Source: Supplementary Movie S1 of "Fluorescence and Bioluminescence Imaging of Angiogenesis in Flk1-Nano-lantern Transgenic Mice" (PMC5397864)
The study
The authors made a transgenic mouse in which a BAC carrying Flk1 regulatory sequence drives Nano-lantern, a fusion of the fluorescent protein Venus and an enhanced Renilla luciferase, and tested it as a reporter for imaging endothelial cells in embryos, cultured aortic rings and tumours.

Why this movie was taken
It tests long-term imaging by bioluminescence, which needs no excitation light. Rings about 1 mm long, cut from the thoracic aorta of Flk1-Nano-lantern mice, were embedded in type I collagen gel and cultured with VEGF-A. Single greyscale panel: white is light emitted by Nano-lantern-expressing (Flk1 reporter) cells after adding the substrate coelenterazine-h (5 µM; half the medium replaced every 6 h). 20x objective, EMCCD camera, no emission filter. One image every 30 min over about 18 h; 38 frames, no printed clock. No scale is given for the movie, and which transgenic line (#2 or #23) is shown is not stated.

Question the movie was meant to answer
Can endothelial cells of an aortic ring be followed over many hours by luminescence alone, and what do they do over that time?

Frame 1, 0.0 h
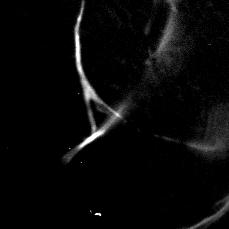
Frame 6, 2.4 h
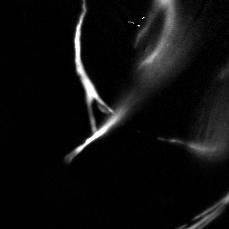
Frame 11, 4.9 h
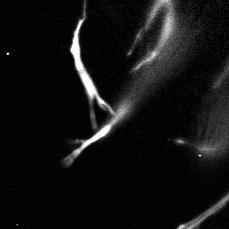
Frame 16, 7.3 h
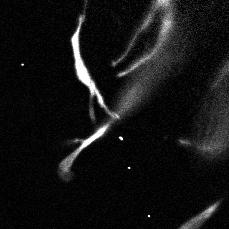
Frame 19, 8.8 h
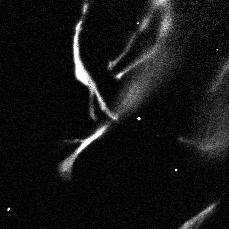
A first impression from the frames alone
A possible fine link is lost early, and both ends regrow along nearly the same line to rejoin about 17 h later. Seen: at 0-1.5 h the branch tip projects past the thick cord and points almost straight at the isolated sprout, with faint specks lying between them. Over the next 2-3 h both ends withdraw. After 10 h the branch extends past the cord again, and from about 14 h the isolated sprout sends a faint process back. A dim unbroken thread spans the gap by 17-18 h, close to the original line once the 8.8-9.2 h field shift is allowed for. Known: regrowing vessels can follow basement-membrane sleeves left by regressed ones. Inference: the first frames may show the end of an existing bridge, and its track (matrix sleeve, retraction fibre or strained collagen) may have guided its repair. The notes covered the re-extension but not that both ends may once have been linked. The early specks are near the noise level.

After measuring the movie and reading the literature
Glowing specks mark a gap vessels later bridge
In one aortic ring, two tiny glowing specks lay at different times in the gap between two vessel sprouts, and the thread that finally joined the sprouts ran close to both places, though an earlier link and any guiding track were not shown.

Vessel sprouts in culture advance, retreat and sometimes join. The question was whether one link was lost early and remade along the same line.

Two needed tests did not support the full claim. Averaging shows no secure early thread: one of three early windows is marginal and two are null, while a ridge measurement of the same kind easily finds the late thread. And the clearest link that breaks in this movie, the short leg of the loop, meets the cord again at a different place. Tests of cause, such as staining or ablating the matrix, cannot be run here.

The faint specks, however, are real. One lies in the gap in 13 of 13 frames from the start, 0.3 pixel from the line between the two tips. A second, not listed by the first reader, appears ahead of the withdrawn sprout, shifts about 11 pixels toward the old tip position, and stays there in 13 of 13 frames, 21-33. The shift includes one 7-pixel step, so two objects are possible. In its period each is the strongest lasting speck in the dark field.

The isolated sprout clearly withdraws; the branch's early projection is only a few pixels. Later the branch grows out 6 pixels off the old line, swings to within 2 pixels, pauses, and reaches the second bead's position at frame 35, while a dim process approaches from the other side. The gap is filled in frames 36-38. The final thread passes about 1 pixel from both bead positions, but 4-5 pixels from the original sprout tip, and registration is uncertain by up to 4 pixels. The upper-right sprout joins the loop with no earlier link visible. So one of three junctions forming in this movie fits the retracing pattern.

My reading is that fine processes or remnants lay in the gap (about 60%). A complete early bridge (about 25%) and guidance by its track (about 15%) are untested. Ordinary filopodial search followed by straightening between fixed anchors explains the repeated line nearly as well.

Figure 6B marks the branch's late growth, but the figure and passages read do not describe the beads, withdrawal or rejoining. Supplementary Figure 4 shows fixed rings and cannot test it. The nearest paper opened describes vascular islands and matrix tracks that appear to reconnect, in fixed tissue not followed over time; another finds emptied sleeves are not reused. What is left as new is a single live sequence, and the other movie cannot repeat it.

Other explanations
1) Filopodial search and tension: the ends were never joined; bead 2 is the swollen tip of a dim filopodium, and the line is repeated because both anchors are fixed. For: regrowth starts off-line and straightens as the ends meet; bead 2 moves ahead of the sprout; two other junctions form without reusing a visible track. Against: bead 1 already on the line in frame 1; no shaft found. About 45%, and overlaps with the best explanation.
2) Collagen aligned by pull between the sprouts. Not testable here; about 20% as a contributor.
3) Shed vesicles or cell fragments, perhaps migrasome-like, as bystanders or cues. Fits bead 1; fits bead 2 less well because it shifts about 11 px before settling, unless two objects are involved. About 30% as the beads' identity.
4) Noise, cosmic strikes or compression: rejected for the beads (13 of 13 frames each in the stated windows); still possible for the marginal 0.21 mid-gap signal.
5) Drift or focus: the frame 19-20 step is corrected; a focus change there could alter which faint parts are visible, but does not explain retreat before it or tip advance after it.
6) Crossing at different depths rather than true contact: open, for this gap and for the loop leg.

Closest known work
Nearest, PMC3655287 (passages read): vascular islands left after regression in rat mesentery, bridged to networks by collagen IV tracks, appear to reconnect; the authors state that islands were not tracked over time. Same idea; what is left here is one live, hours-scale sequence in an aortic ring, without matrix staining. It also describes Mancuso 2006 (regrowth along sleeves; original not opened).
PMC6863948 (passages read): fully emptied sleeves in cornea are not reused after 30 days; counter-example to guidance.
PMC6713949 (passages read): review; neovessels in collagen alternate elongation and regression and later join; covers the ordinary part of this event.
PMC11473597 (passages read): review; migrasomes may mark paths, and monocyte migrasome tracks promote capillary growth in chick; there monocytes, here possibly endothelium.
PMC3496552 (passages read): tip-cell microvesicles along filopodia in fixed human fetal brain.
PMC6557217 (abstract opening only): opposing filopodia meet before capillary anastomosis.

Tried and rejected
Noise origin of the specks: rejected by persistence and dark-field ranking. The box null in a check has a low median but its maxima are strikes or tissue, so persistence, not single-frame height, carries the claim.
Early thread: 1 of 3 early windows marginal, 2 of 3 null. Frames 21-23 gave an on-line excess of 0.65 (limit 0.49), gone in frames 24-27 (0.10); with single-frame specks nearby it was not used. Shaft from bead 2 to sprout: contrast -0.17 in frames 21-23 and -0.04 in frames 24-27.
Frames 15-17 gave very many spurious persistent peaks elsewhere, bead 2 was not distinguished there by that ranking.
Track reuse as a general behaviour: the loop leg counts against it.
First registration script failed. Chained drift was not used because errors accumulate and bead 2 is stationary without it.

